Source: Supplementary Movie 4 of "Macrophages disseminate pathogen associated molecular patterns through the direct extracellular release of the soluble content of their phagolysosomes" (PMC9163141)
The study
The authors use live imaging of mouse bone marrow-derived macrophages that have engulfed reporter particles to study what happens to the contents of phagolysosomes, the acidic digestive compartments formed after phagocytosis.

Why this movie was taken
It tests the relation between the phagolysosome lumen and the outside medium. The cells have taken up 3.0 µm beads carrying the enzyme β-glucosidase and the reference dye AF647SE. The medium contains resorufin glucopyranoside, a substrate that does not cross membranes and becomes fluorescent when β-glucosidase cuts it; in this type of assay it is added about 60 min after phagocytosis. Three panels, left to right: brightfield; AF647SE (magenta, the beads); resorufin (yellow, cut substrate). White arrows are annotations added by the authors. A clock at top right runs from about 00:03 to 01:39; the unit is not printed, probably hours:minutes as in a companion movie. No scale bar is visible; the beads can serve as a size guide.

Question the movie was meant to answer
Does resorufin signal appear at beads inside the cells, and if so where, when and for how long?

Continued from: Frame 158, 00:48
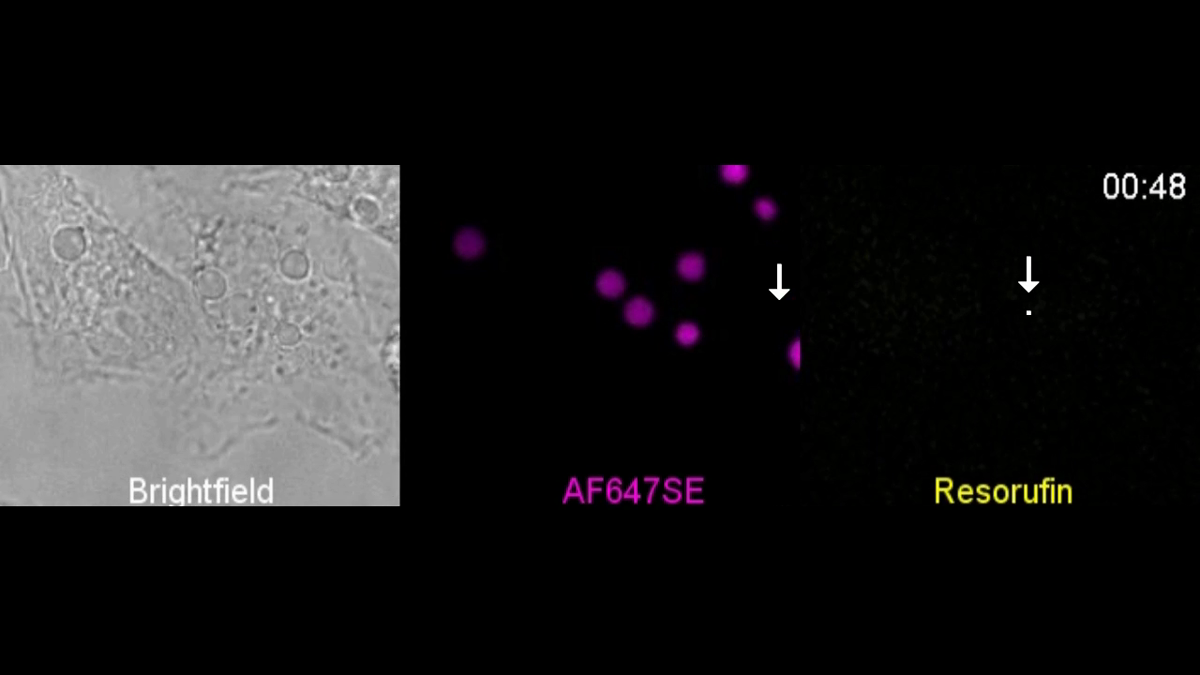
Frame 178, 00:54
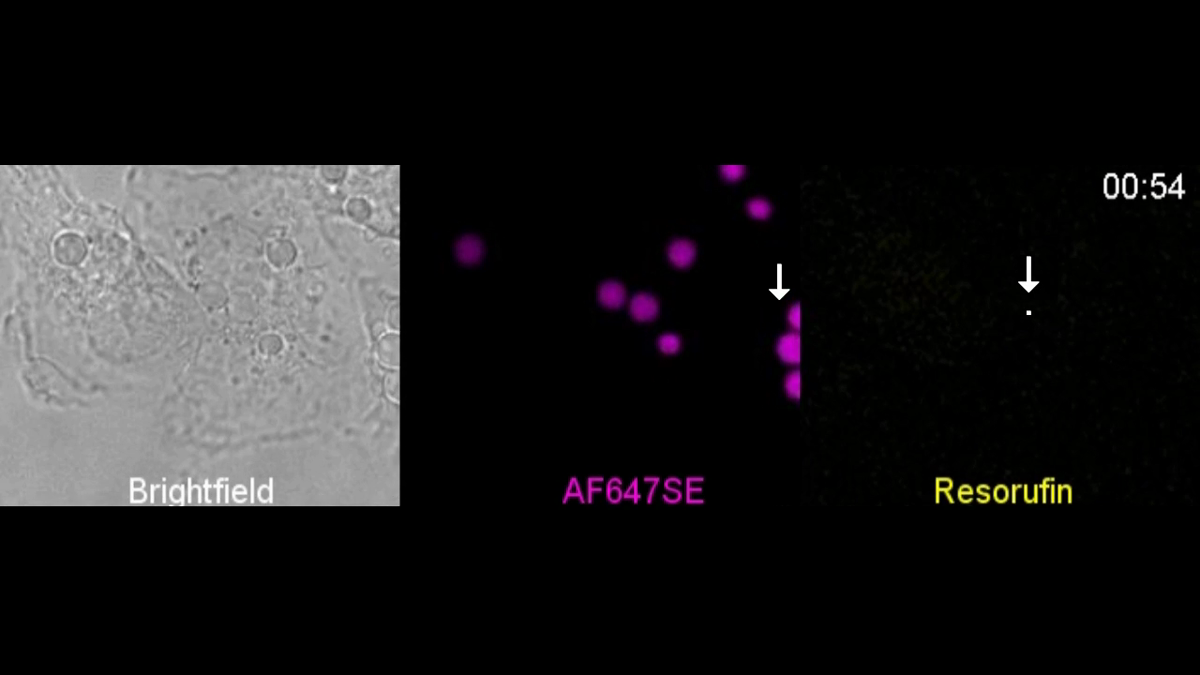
The macrophages swap phases again: the left cell contracts while the central one spreads. By 00:54 the left cell's thin lower lamella, still flat at 00:51, has pulled away, leaving a curled, looped margin like those at 00:30 and 00:36. The central cell's concave edge has filled out into a broad, rounded lobe, so the adhesion points suggested at 00:42 were short-lived if they were adhesions. Actomyosin contraction and actin-driven protrusion probably alternate here.

Inside the central cell, the small bead travelled about two-thirds of a diameter back toward the pair and lower margin, while the right-hand bead moved about half a diameter toward the upper side, mostly by 00:51. The pair pivoted by roughly 25 degrees and drew closer. These differing paths again fit local transport or flow.

Three beads now crowd the right edge, so their earlier departure was reversible, probably through host-cell movement. They approach the spot marked in the AF647SE panel, but no bead, including these partly visible ones, shows resorufin, so substrate entry remains undetected.

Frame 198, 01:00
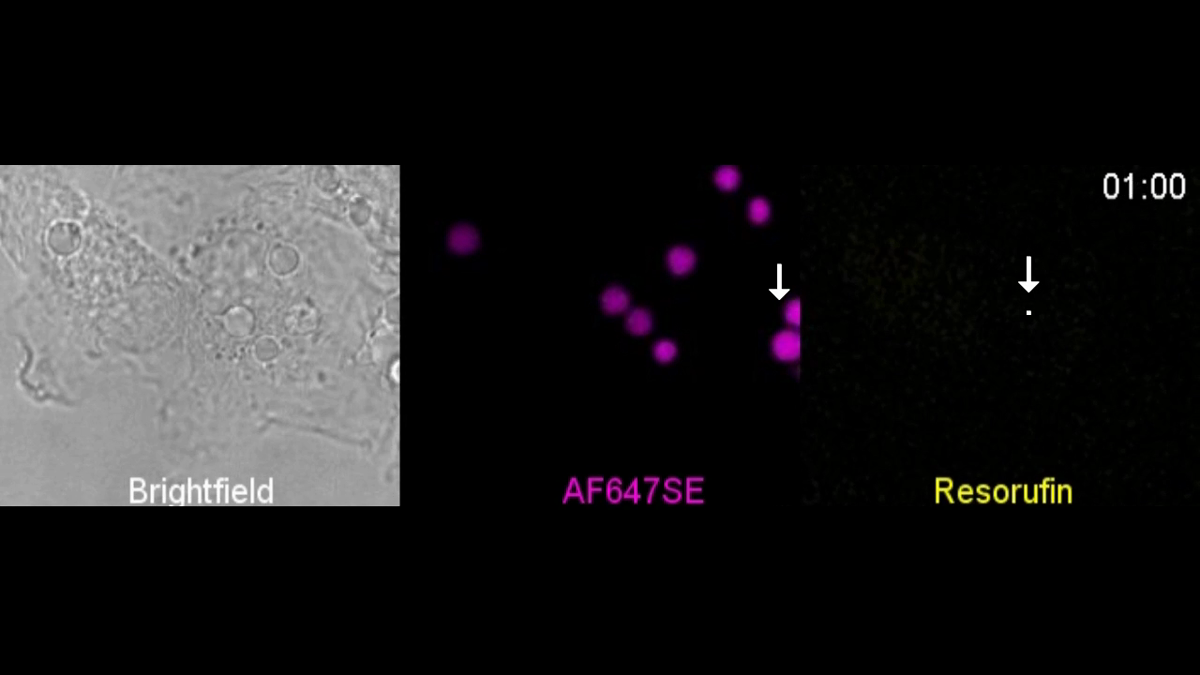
Both macrophages now contract, rather than swapping phases as before. The left cell re-spread by 00:57, but by 01:00 its granular cytoplasm had condensed into a diagonal band, leaving a curled fold at the former margin. The central cell's broad lobe collapsed into ruffled folds at 00:57, then withdrew, leaving a straight strand beyond its lower margin, probably a collapsed edge or retraction fibre still stuck to the substrate. Actomyosin contraction probably drives both.

In the central cell, the pair moved about half a bead diameter toward the small bead by 00:57, then pivoted by roughly 20 degrees as the small and right-hand beads shifted toward the lower margin. A rounded, granular body without AF647SE appears beside them by 01:00, perhaps a macropinosome or a folded ruffle. If it is a macropinosome, it would carry medium, but no delivery to a bead is detectable.

No bead shows resorufin, including the two large ones at the right edge, so simultaneous contraction has not coincided with detectable substrate entry.

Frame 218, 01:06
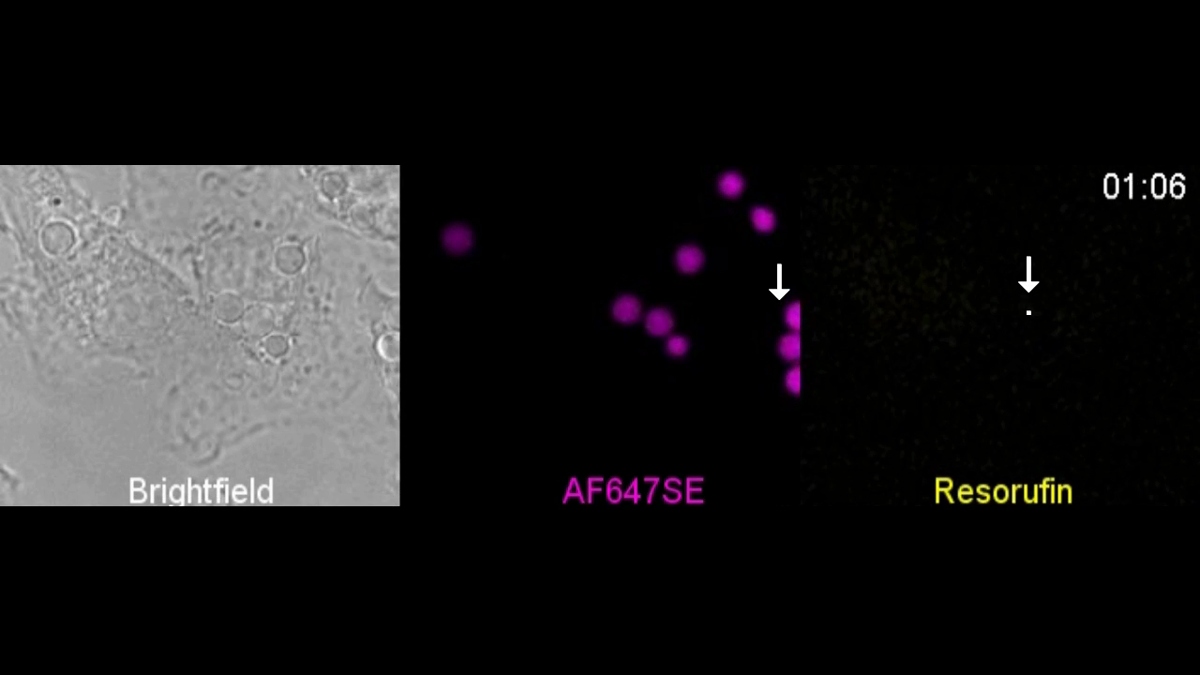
The two macrophages re-spread after contracting together. The left cell's granular cytoplasm has broadened, and its curled fold opened into a ruffled loop by 01:03 before giving way to a thin, ragged margin by 01:06. The central cell lost the straight strand beyond its edge and pushed out a broad, ruffle-edged lobe, consistent with renewed actin-driven protrusion.

Inside the central cell, the phagolysosomes share a shift toward the right-hand bead's side, mostly by 01:03, but unequally: about half a bead diameter for the pair's upper bead and the small one, and two-thirds for the pair's lower bead. The pair pivoted by roughly 20 degrees, and the small bead closed up to it. Cell-wide carriage plus local transport or flow fits this. The AF647SE-free granular body had vanished by 01:03, so it was short-lived, as either a folded ruffle or a macropinosome could be.

A third bead now shows at the right edge. No bead has resorufin signal, so substrate entry remains undetected.

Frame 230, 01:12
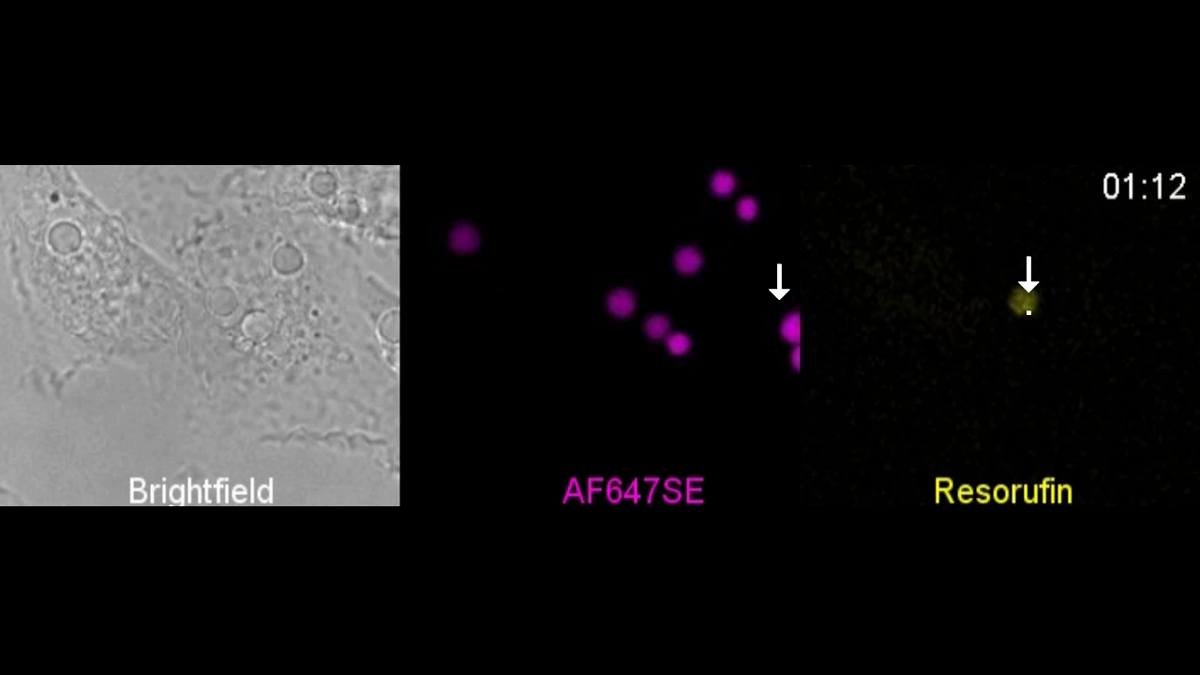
The upper bead of the central pair now carries cut substrate, the first sign that medium has reached a phagolysosome lumen. At 01:09 this bead had at most a trace of resorufin, barely above noise, but by 01:12 a strong bead-sized signal, more than ten times brighter, coincides with its steady AF647SE. At least some β-glucosidase has therefore survived and stayed active.

The pair's lower bead and the small bead remain dark, so access looks specific to one compartment. The abrupt onset fits brief opening to the outside, followed by reclosure that retains product, but fusion with a substrate-filled vesicle could look the same. A pH rise unmasking earlier product is also possible. Rupture into the cytosol alone would not supply this substrate.

Both macrophages contracted again: the left cell condensed, and the central cell withdrew its lobe, leaving a thin strand. The pair's gap widened by about a quarter of a bead diameter. Since similar contraction at 01:00 brought no signal, it is not sufficient by itself.

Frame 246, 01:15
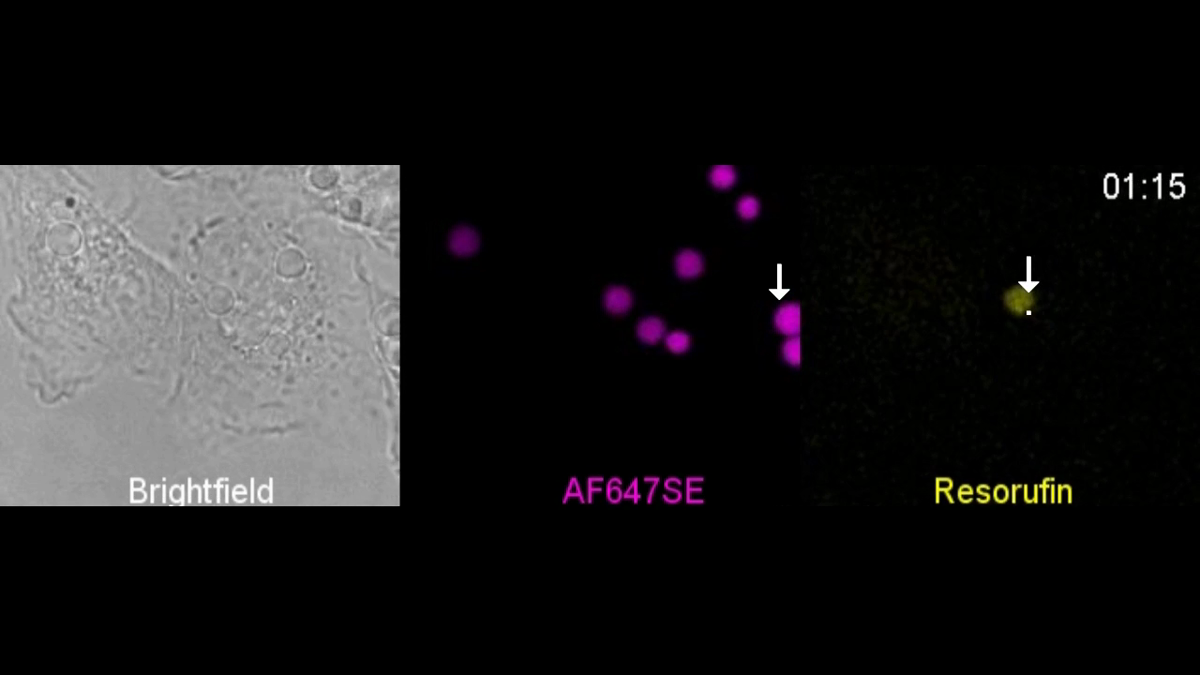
The phagolysosome around the central pair's upper bead keeps its cut substrate for at least one further time point and becomes about a fifth brighter at unchanged AF647SE. Its resorufin moved with the bead, about a fifth of a bead diameter toward the left cell, while the small white dot stayed put, confirming that the dot is annotation. Product therefore stays mainly at this compartment rather than visibly spreading into the cytoplasm. The rise suggests that cleavage is still outpacing any leak, whether on trapped substrate or on substrate that keeps entering; a rising luminal pH could also brighten existing product.

The lower bead, now pivoted about 10 degrees around its partner, and the small bead remain dark, as do the two beads moving in at the right edge. This strengthens the case for compartment-specific access.

Both macrophages re-spread: the left cell pushed out a broad, ruffled lobe, and the central cell's thin strand gave way to a wide lamella with a curved ruffle, probably by actin-driven protrusion. This reshaping neither visibly cleared the signal nor added a second resorufin-positive bead.

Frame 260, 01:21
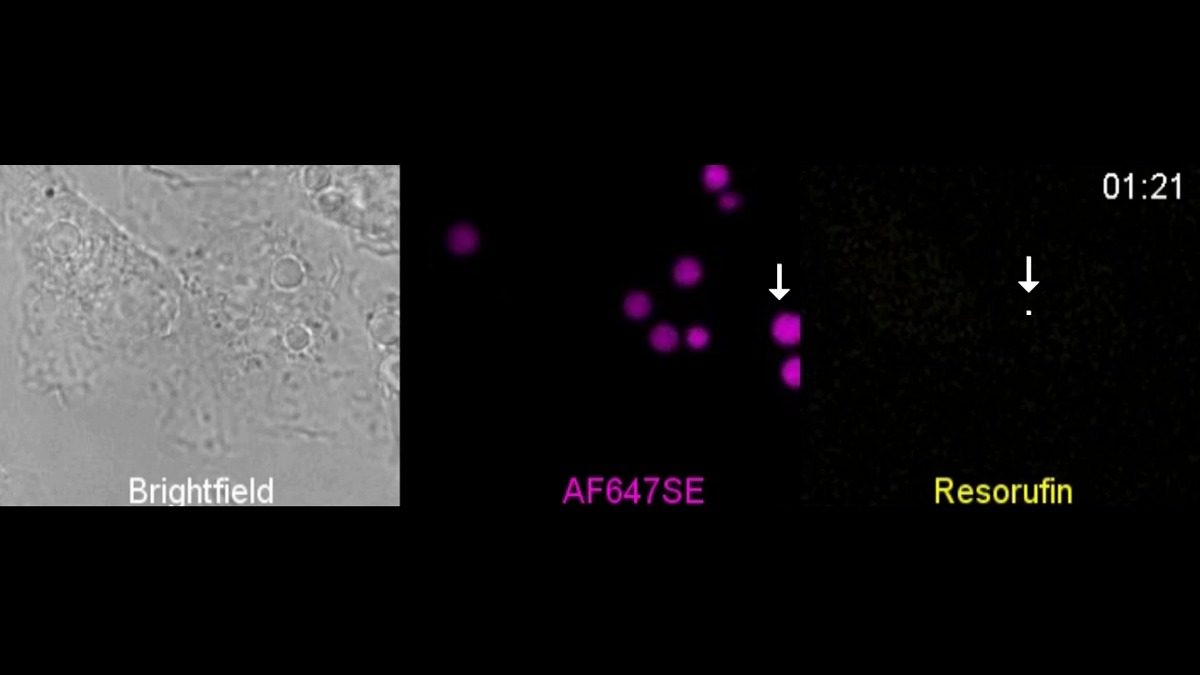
The phagolysosome around the pair's upper bead abruptly loses its cut product, so lumen signal was only transient. Resorufin was gone by 01:18 and still absent at 01:21, leaving it bright at just two time points. AF647SE remained clear on that bead, so loss of the bead or defocus cannot explain this.

A second opening could have flushed product into the medium. Resorufin could instead have crossed the membrane, since it is membrane-permeant even when charged (PMC9032648) and its substrate is not, or dimmed as the lumen re-acidified. The central cell's granular cytoplasm carries only a faint diffuse signal, so close to noise that neither spread into the cytoplasm nor its absence can be shown. The "reclosed and retained product" reading from 01:12 now holds for minutes at most, and any continuing cleavage no longer keeps pace with loss.

The pair drew almost together by 01:18, then reopened its gap as the phagolysosomes shifted toward the right-hand bead's side. Both macrophages kept remodelling their margins. No other bead became resorufin-positive, so access remains restricted to one compartment.

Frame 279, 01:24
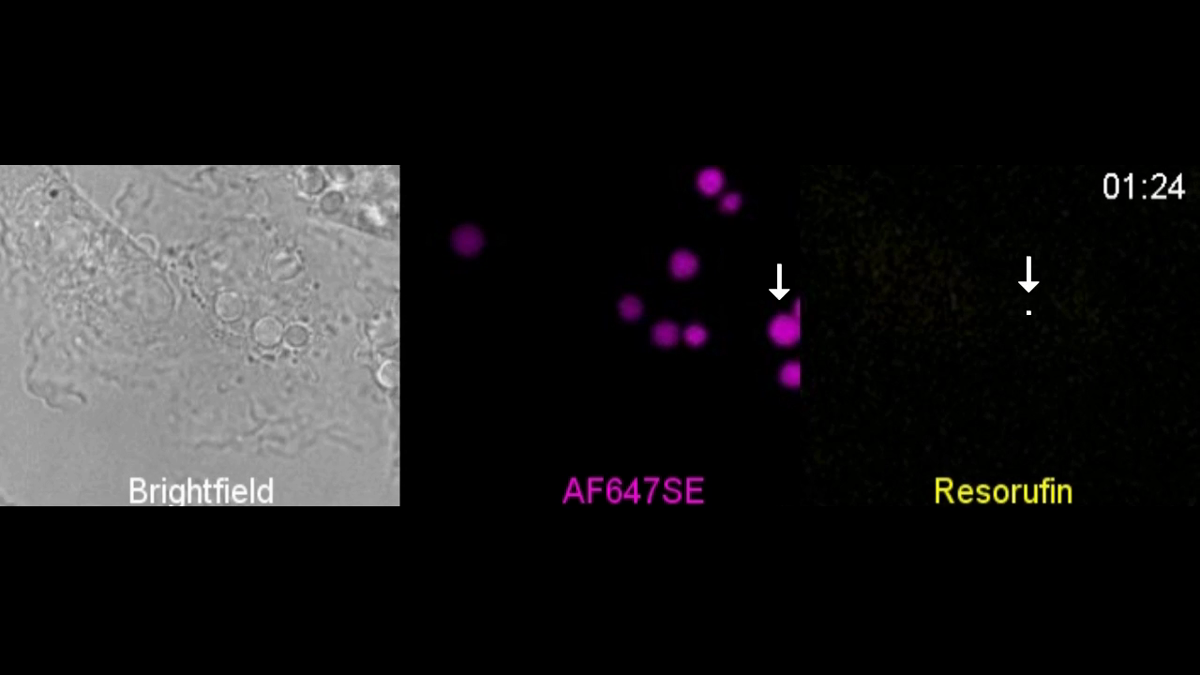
The phagolysosome that briefly held cut substrate stays dark for a third time point, so no second entry has followed its resorufin pulse. Its AF647SE is now smaller and dimmer, probably because the bead moved partly out of the fluorescence focal plane. That makes this single dark frame slightly less certain, but cannot explain the loss already seen at 01:18. A closed lumen fits the lasting darkness, although re-acidification or enzyme damage could also hide fresh cleavage.

The central macrophage still shifts its phagolysosomes unequally. The former resorufin-positive bead moved about a quarter of a diameter toward the left cell and its partner barely moved, so the pair pivoted by roughly 15 degrees; the small bead now nearly touches the partner. Local transport or flow again fits this.

The left macrophage's ragged lower margin became a ruffled, curled edge, and a large oval, possibly its nucleus, now stands out beside its neighbour. All other beads, including a third re-entering at the right edge, remain without resorufin.

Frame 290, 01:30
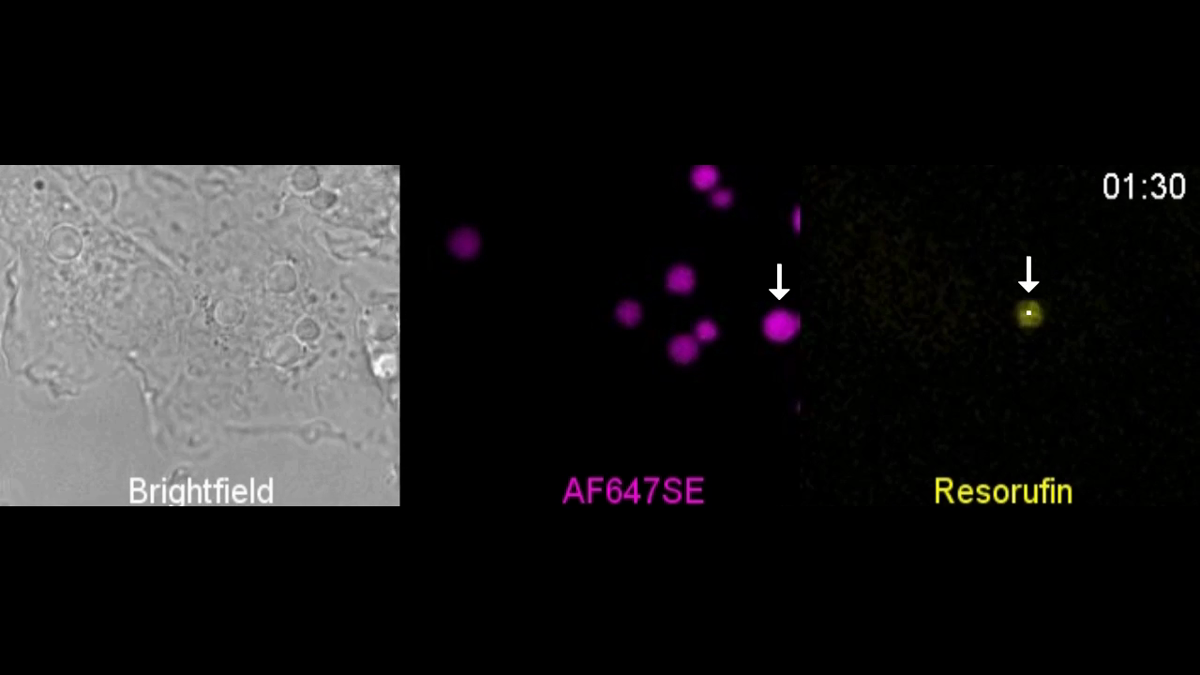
The phagolysosome around the pair's upper bead fills with cut substrate a second time. Its resorufin was absent at 01:27, when AF647SE showed the bead back in better focus, then reappeared bead-sized by 01:30. The dark interval, four time points from 01:18, was therefore real.

This rules out loss of enzyme as its cause, since active β-glucosidase remains on this bead. Repeated on-off pulses in one compartment favour intermittent openings to the medium, probably brief fusion with the plasma membrane. Repeated delivery of endocytosed fluid or swings in luminal pH could still produce them. Every other bead stays dark, either because its lumen remains isolated or because its enzyme has been damaged.

The pair separated by about three-quarters of a bead diameter, nearly all of it before the signal appeared, while the lower bead and the small one pivoted together. The central cell has also redrawn its lower margin into strand-like folds. A widening gap and margin remodelling also accompanied the first onset, but both have occurred without signal, so any causal link is a guess.

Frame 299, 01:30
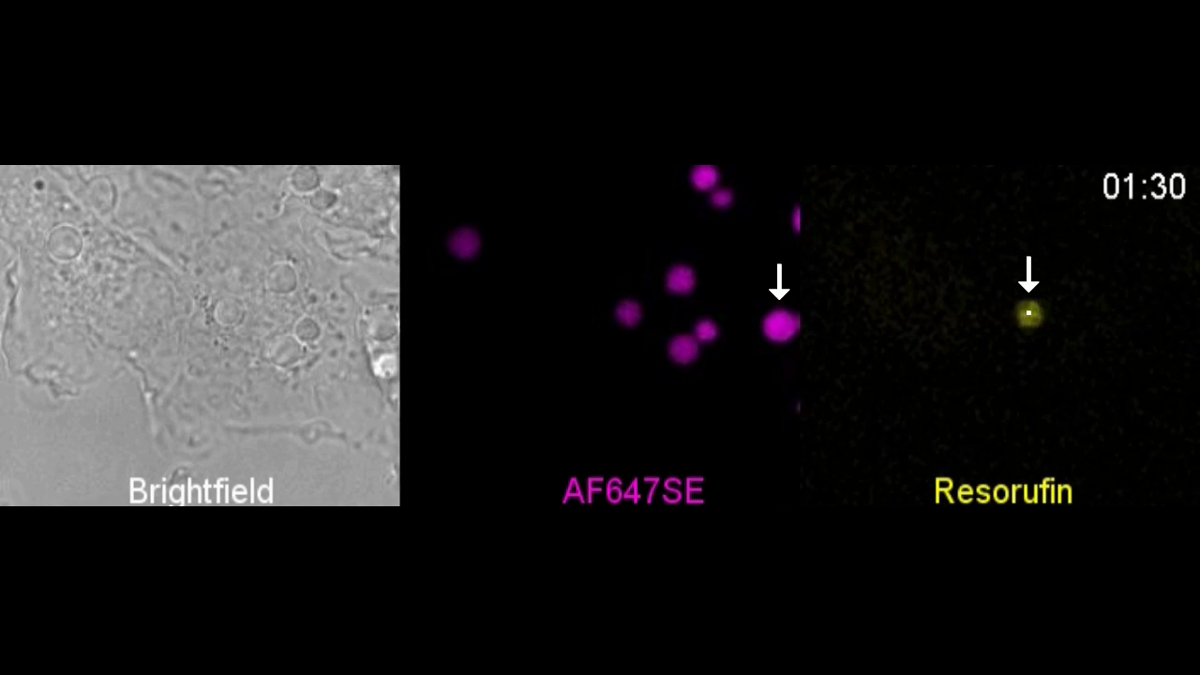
The macrophages show no new activity here: the clock stays at 01:30, and cell margins, beads and resorufin are unchanged apart from slight flicker. The movie is holding one time point, so this adds nothing on how long the second resorufin pulse lasts and should not count as retention of product.

The held view does help show where the product is. Resorufin matches the footprint of the separated pair's upper bead, with no visible halo in the surrounding cytoplasm, as expected if β-glucosidase is cutting substrate within that compartment. Bleed-through from AF647SE is unlikely, because this bead is among the dimmer ones, while the brightest, arrowed in the AF647SE panel near the right edge, has no resorufin. That arrow therefore marks a different bead from the resorufin-positive one. Whether the phagolysosome is still open or has already closed around its product cannot be judged from a single time point.

